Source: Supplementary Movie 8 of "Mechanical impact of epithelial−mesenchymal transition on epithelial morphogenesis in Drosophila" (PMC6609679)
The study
The authors use live imaging, laser cutting and a computer model to ask which forces act in the ventral mesoderm of the Drosophila embryo at the stage of mesoderm invagination.

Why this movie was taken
It compares two laser treatments in living sqhKI[eGFP] embryos. Green is myosin II (GFP knock-in at sqh). Both embryos had apical cuts at the anterior and posterior sides, 144-176 µm apart, to isolate the central mesoderm. Left: apical cuts only. Right: apical cuts plus a mid-plane cut, a 33 x 82 µm rectangle lasered 17 µm deep, intended to spare apical myosin. Top row: apparently the ventral surface view; bottom row: apparently the transversal section, apical side up (views inferred from the matching figure, not labelled). The methods give one z-stack every 81 s; no clock is printed, and one stack per movie frame is not confirmed. Scale bars probably 10 µm, as in the figure; not stated for the movie.

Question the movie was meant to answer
How do apical myosin and the shape of the ventral tissue behave over time in the isolated region, with and without a mid-plane cut?

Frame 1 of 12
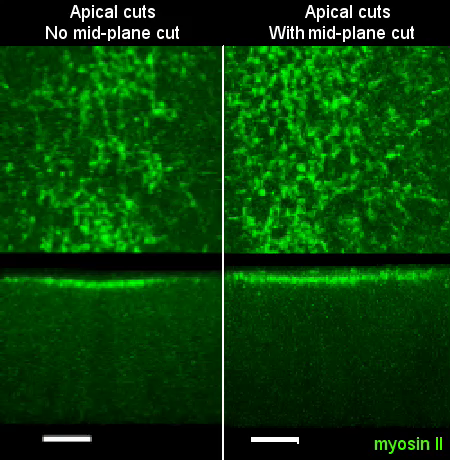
The presumptive mesoderm is a single sheet of tall columnar cells along the embryo's ventral side, with apices facing out and bases toward the yolk. In these cells, Twist and Snail are known to activate Fog and T48 signalling, which drives RhoGEF2, Rho1 and Rok to assemble contractile actomyosin under the apical surface. Adherens junctions couple these networks from cell to cell, so apices shrink and the sheet furrows inward. Tension normally runs strongest along the anterior-posterior axis (PMC5440693); the apical cuts should release it from neighbouring tissue. The mid-plane cut then asks whether apical contraction is enough to fold the isolated sheet, or whether mechanical continuity deeper in the cells, probably through their lateral cortices, is also needed.

Both embryos have already recruited apical myosin, seen face-on as patches and short strands and in section as a thin layer at the outer surface. Invagination has barely begun in either: if the bars are 10 µm, both layers dip by less than about 1 µm, so the two sheets start with nearly the same shape. With the mid-plane cut, myosin is still abundant at the surface, consistent with the deep cut sparing the apical network. The broader, denser myosin in that embryo could reflect stage or orientation as much as treatment. No deep lesion is visible in this channel.

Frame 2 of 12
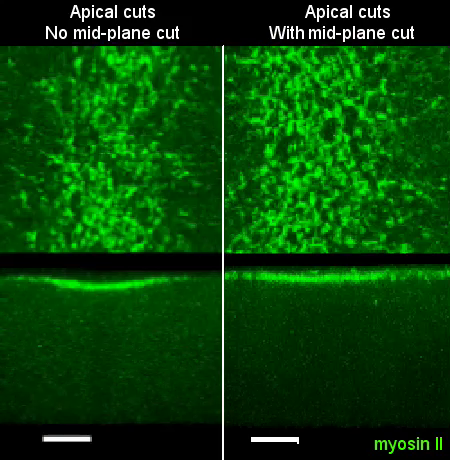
Mesodermal cells in both embryos are loading more myosin II onto their apices, but only the tissue without a mid-plane cut is converting that contraction into a slightly deeper bend. There, the scattered patches fill in to a more continuous mesh along the midline, and the apical layer in section changes from a shallow dip to a smooth, slightly deeper bowl.

After the mid-plane cut, myosin also strengthens into a dense network, now concentrated in a central band as the flanks dim, so the apical machinery is evidently still working. Central cells may be pulling the surface together, or recruiting myosin faster than their neighbours; without membrane outlines these cannot be separated. A few myosin-poor gaps ringed by signal are probably apices lagging behind. Yet the layer remains almost flat, which fits a need for mechanical continuity below the apex, although a slightly younger embryo could look similar this early.

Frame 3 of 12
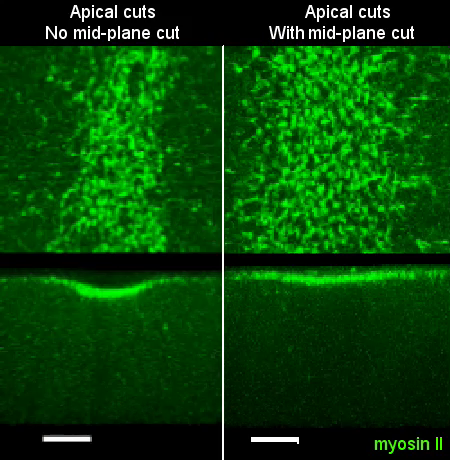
Without the mid-plane cut, apical constriction is now clearly becoming a furrow. The mesodermal cells have drawn their myosin into a narrower, denser band along the midline, and in section the same layer is shorter, thicker and bent into a bowl nearly twice as deep. Narrowing and deepening together suggest that apices are shrinking and pulling the flanks inward, rather than just recruiting more myosin, and that anterior and posterior apical continuity is not needed to start bending.

After the mid-plane cut, the apical network fills in and grows denser but does not yet narrow: gaps within the band close while its width stays the same or increases slightly. The layer gains only a faint central sag, about 1 µm against nearly 3 µm in the other embryo if the bars are 10 µm. Some myosin strands on the flanks run across toward the band, probably cortices stretched by central contraction. So these apices are still loading myosin, yet produce little inward displacement. The sag softens the earlier contrast: bending here is weak or delayed, not absent, and a difference in stage remains possible.

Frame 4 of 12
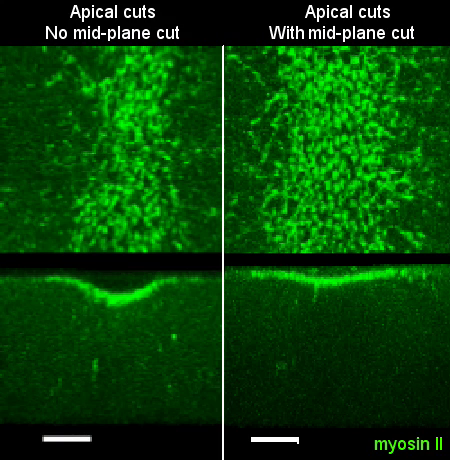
Without the mid-plane cut, the mesoderm keeps folding inward, and the furrow is sharpening as well as deepening. Its rounded bowl is becoming a shallow V, with the densest myosin at the bottom and thinner myosin lining sloping sides, so cells beside the midline are probably being tilted and drawn in by the constricting centre. Short upright myosin streaks and specks now also appear well below the apical layer on both sides of the midline. They resemble the lateral myosin seen in the study's uncut embryos at this bowl stage, and in other work lateral myosin accompanies apical constriction and is thought to pull along the apical-basal axis (PMC8896829).

After the mid-plane cut, the apical network begins to gather: its band narrows by a few percent and the layer shortens in section. The sag reaches nearly 2 µm if the bars are 10 µm, a little under half the other furrow's depth. This tissue can therefore contract in its plane and bend a little, but turns less of that into inward movement, as expected if deeper coupling is lost; a lag in stage remains possible. Several flank strands now run obliquely or along the band, weakening my earlier reading that they are stretched toward it. A short myosin thread hangs from the apical layer near the midline and a patch lies deep at one side; both could be lateral cortex, but one frame cannot establish that.

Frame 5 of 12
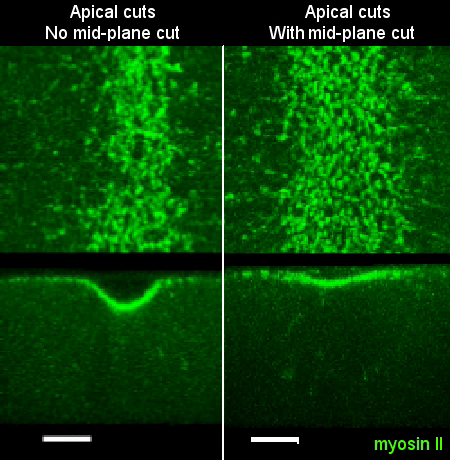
Without the mid-plane cut, the mesoderm has moved from a broad bend to a defined furrow. Its walls are steeper, its mouth has narrowed between sharper shoulders, and its floor lies deeper, while the surface band of myosin has tightened around the midline. Cells at the shoulders are probably being tilted and pulled inward as central apices shrink. The flanks stay flat with only thin, beaded myosin, so bending is concentrated where contractility is high. A few myosin-ringed gaps within the band may be apices constricting late. The deep myosin streaks seen last time have mostly gone from this section, leaving a few faint specks.

After the mid-plane cut, the bright apical layer shortens again, mainly from one side, and its flanks break into weak dots, yet the central sag barely deepens. In-plane contraction thus continues while inward movement nearly stalls. From a similar depth the other furrow gained over 1 µm in a single interval, whereas this one gains about 0.2 µm, so a simple lag in starting stage explains the gap less well than slower progress after the cut; one embryo per treatment cannot settle this. The thread under the apical layer has shortened to a stub. A slanting myosin thread and deeper patches lie below both edges of the band, so lateral-like myosin can still appear in this embryo.

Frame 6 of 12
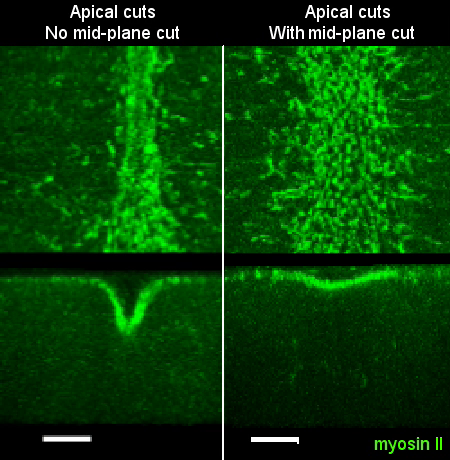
Without the mid-plane cut, the mesoderm has moved from gradual bending into rapid invagination: furrow depth nearly doubles in this single interval, the largest step so far, and the bowl becomes a steep V. Myosin lines both walls, so cells beside the midline have been carried inward along with the central apices. From the surface, the band collapses to a narrow strip that stays wider toward one end, so folding is uneven along the embryo's length. The earlier myosin-ringed gaps are gone, either constricted or hidden in the fold. In intact embryos a similar switch to rapid folding is known and is credited to lateral myosin and possible ectodermal compression as well as apical constriction (PMC8896829). The upright deep myosin seen as the bowl formed fits a lateral contribution, but little is visible below the furrow now, so its role in this step cannot be judged.

After the mid-plane cut, the apical network still tightens, its dense band narrowing and more flank strands trailing across toward it, again suggesting outward-lying cortex under pull. Yet the sag deepens only slightly, to about 2 µm if the bars are 10 µm. Small myosin patches persist deep below the edges of the band. Contraction therefore continues without the fast inward phase, strengthening the case that deeper mechanical continuity helps convert apical tension into folding.

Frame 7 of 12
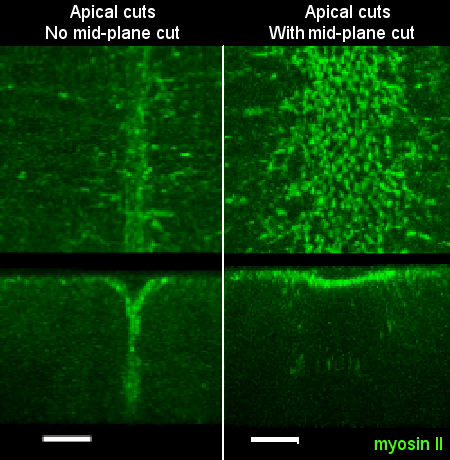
Without the mid-plane cut, the mesoderm has completed the switch to rapid invagination: the furrow more than doubles in depth in one interval, an even larger step than the last, and its walls meet. The V becomes a Y, with a long myosin-lined stem under a small open mouth, so the opposing apices are now face to face inside the embryo. The surface band fades to a faint strip because most contractile apices have been carried inward, though light loss with depth may add to the dimming.

After the mid-plane cut, bending stops and may be starting to reverse. The sag is slightly shallower, the dense band is slightly broader and looser, and its myosin is somewhat weaker though still abundant, so the tightening I described last time has not continued. The network may be pulling against a load it cannot overcome. A faint row of upright myosin streaks, about 15 µm wide, appears about 18 µm below the surface if the bars are 10 µm, which matches the stated depth of the cut. Further specks run up toward the surface on both sides. They could be lateral cortices, as seen in uncut embryos, or myosin gathering at the wound edge; their match to the cut depth favours some link to the cut.

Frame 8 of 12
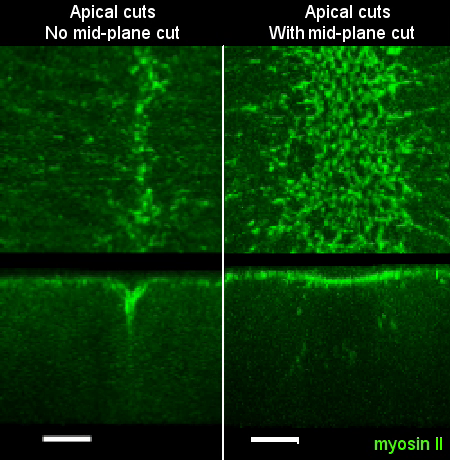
Without the mid-plane cut, the mesoderm has passed from inward folding to closing the furrow behind it. The flanking cells have drawn together over the midline: the open mouth is narrower and shallower, and a beaded seam of myosin now marks where the two sides meet at the surface. The long internal stem has faded below a short, bright stalk, leaving only a weak column. Internalized apices may be dismantling their myosin, as expected once constriction is done, but they could also have moved too deep to image well; the fading does not show that the furrow retreated.

After the mid-plane cut, the apical sheet remains outside and flattens further. Its myosin layer is slightly weaker, and the dense network is opening into coarser strands around myosin-poor gaps, with long fibres reaching into the flanks. Outward pull from neighbouring tissue, or patchy weakening of the network, could explain this. The deep row of upright streaks has broken into patches lying slightly shallower than before, with a slanting thread on one side and specks higher up on the other. Together these outline an arch around a zone that is poorer in myosin than the cytoplasm at either side, possibly the margin of the cut region.

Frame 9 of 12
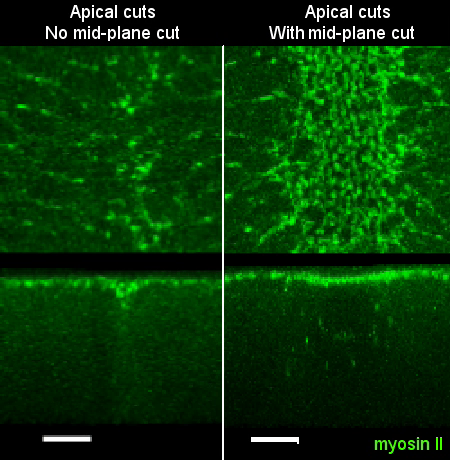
Without the mid-plane cut, the tissue has all but sealed over the invaginated mesoderm. In section the open mouth has shrunk to a small myosin knot just under a nearly flat surface, and the stalk below it is almost gone. The surface seam has broken into separate patches, so this closure does not seem to rely on one continuous myosin cable. Flank cells carry more short strands aimed across the midline, perhaps junctions pulled toward it as these cells, probably future ectoderm or mesectoderm, take up the vacated surface.

After the mid-plane cut, the apical band becomes more sharply bordered along one side but no more compact: its width is unchanged and its core is no denser. Myosin lines part of that border, where flank strands attach, suggesting tension between contractile and passive cells. The sag becomes slightly shallower again, so apical myosin is holding the flanks but not folding the sheet. The deep myosin still forms an arch, and its roof has moved closer to the surface, to about 12 µm below it if the bars are 10 µm. Shortening of severed lateral cortices toward the apex, or upward closure of the wound, could move it this way.

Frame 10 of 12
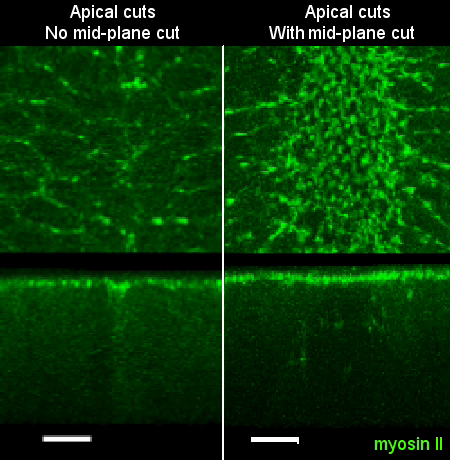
Without the mid-plane cut, the surface epithelium is settling into a continuous sheet over the internalized mesoderm. The midline knot is shallower and the seam has thinned to a few isolated patches, so closure is nearly complete. Myosin now sits mostly in short strands, many running across the midline. I read these earlier as junctions under pull, but they could equally be junctional myosin between anterior-posterior neighbours, a polarity known in ectoderm as germband extension begins (PMC11081494).

After the mid-plane cut, the mesoderm loses about half of its remaining sag while apical myosin, though thinner, still covers a broad band. The sharp border seen last time is no longer distinct, and myosin-poor gaps take up more of the band, so the network is slowly loosening rather than making progress. Long flank strands still converge on it, one now nearly continuous, consistent with tension balanced by the surrounding tissue, which may be pulling the sheet flat. The roof of the deep myosin arch has risen again, to about 10 µm below the surface if the bars are 10 µm, and a thin upright thread stands at one side. This steady approach to the apex suggests one moving boundary rather than scattered debris.

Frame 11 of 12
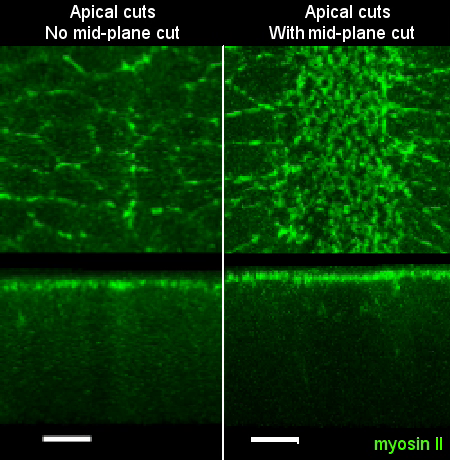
Without the mid-plane cut, the ectoderm-side cells have finished closing over the mesoderm: the midline knot has risen flush with a flat, continuous apical layer, and only a faint, blurred column of signal remains below it, a trace of the internalized tissue or its midline. A beaded myosin line reappears along part of the midline, so some of the seam was probably sitting below the surface before. These may be new junctions between cells meeting from the two sides, probably mesectoderm. Flank strands now link into partial polygonal outlines, favouring junctional myosin over free fibres.

After the mid-plane cut, the mesoderm is still outside and its sag is essentially gone, although its apices keep a broad myosin mesh. Myosin again lines part of the band's border. The persistent flank strand now forks like a cell vertex, so these strands are probably junctions of cells stretched toward the band. The deep specks are fainter, and those under the band now lie only about 7 µm below the surface if the bars are 10 µm, so the boundary has kept rising as the sheet flattened. Failure to fold cannot be explained by complete loss of apical myosin, though the face-on mesh is clearly thinner than when the sag was deepest.

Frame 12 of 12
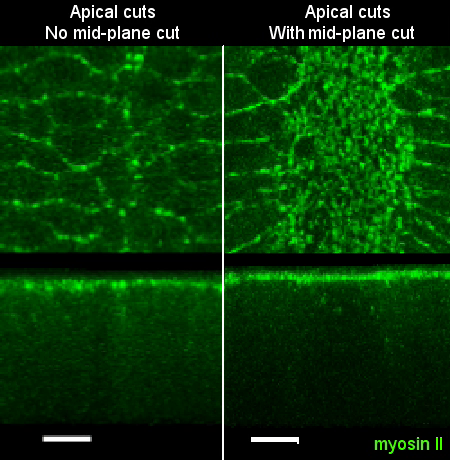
Without the mid-plane cut, the surface cells are consolidating into an ordinary epithelium over the internalized mesoderm. Their myosin strands now join into longer, curved outlines around large cells, many elongated across the midline, which strengthens the junctional reading. The midline remains only a broken row of dots, and the section stays flat, with just a faint column below.

After the mid-plane cut, the mesoderm ends the movie unfolded, with its apical mesh, thinner but intact, still spread across a flat layer. The forked flank junction now runs unbroken into the band, and the border is scalloped around large, myosin-poor flank cells on both sides. Contractile cells are probably pulling on these neighbours through shared junctions, so tension reaches the flanks without bending the sheet. A few deep specks remain, only about 6-7 µm below the surface if the bars are 10 µm. Apical myosin and its in-plane pull therefore appear insufficient for folding here; deeper mechanical continuity is probably required, although a surface-mechanics model folds a curved sheet without lateral or basal forces (PMC9187723). General laser damage remains an alternative, and this is one embryo per treatment.

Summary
Mesodermal cells assemble myosin II under their apices and contract. In an intact sheet this is known to be coupled through junctions, lateral cortices and cytoplasm so that shrinking apices bend the tissue inward. Times assume one frame per 81 s and lengths assume 10 µm bars; both are unconfirmed.

Without the mid-plane cut, the myosin band condensed while the sheet bent slowly to about 6 µm (frames 1-5, about 0-5 min). Upright deep myosin, probably lateral cortex, appeared briefly as the bowl formed (clearest in frame 4). The furrow then deepened abruptly to a closed, myosin-lined stem nearly 30 µm deep (frames 6-7, about 7-8 min). Flanking cells closed over it, and by frames 11-12 (about 13-15 min) a flat surface epithelium with junctional myosin outlines remained.

With the mid-plane cut, apical myosin also became a dense band, which narrowed in frames 4-6, with a sag that peaked at about 2 µm in frame 6. From frame 7 the sag receded steadily and the mesh thinned without further compaction; the mesoderm ended flat and outside. Much of its myosin persisted, and flank junctions converged on it, probably under tension. Deep myosin near the cut depth formed a row in frame 7, then approached the surface as the sheet flattened.

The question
The movie answers the descriptive question clearly. With apical cuts only, the isolated region concentrates apical myosin and folds completely (frames 4, 7 and 9). Adding the mid-plane cut leaves a broad apical myosin band but only a transient sag, then a flat sheet (frames 4, 6 and 12). Apical myosin and its apparent in-plane pull were therefore not sufficient for folding here.

It answers the mechanism only partly. The result supports a need for mechanical continuity below the apex, and matches work in which lateral myosin aids folding (PMC8896829). A model in which surface forces alone make the furrow (PMC9187723) disagrees. No membrane marker shows what was severed, tension was not measured, and general laser damage, later thinning of apical myosin or an initial stage difference could contribute. There is one embryo per treatment.

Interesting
First, the deep myosin after the mid-plane cut rises from about 18 to 6-7 µm below the surface (frames 7-12), as an arch around a myosin-poor zone. It may be severed lateral cortices shortening toward the apex, or a wound margin closing upward. The rise is fairly certain, the structure is not. A membrane marker, and a cut at another depth, would separate these.

Second, flank cells acquire strands running across the midline direction in both embryos (clear in frames 9-12), so this myosin does not require a completed fold. It could reflect ectodermal patterning, tension, or both; in other embryos mesoderm pull stretches the ectoderm without significantly changing its myosin polarity (PMC11081494). The strands are fairly certain, their cause is not. E-cadherin imaging, junction ablation and patterning mutants would separate these.

Third, the sag after the mid-plane cut reverses as soon as it stops growing (frames 6-12), while the face-on myosin excess over the flanks falls by nearly half. In other work, blocking Rho1 before the rapid phase also makes the dip relax (PMC8896829), so this sheet may never have passed that transition. Elastic recoil, pull from neighbours, weakening contraction or healing could each flatten it. Confidence is low. Cutting the flanks late, or tracking membranes in more embryos, would discriminate.

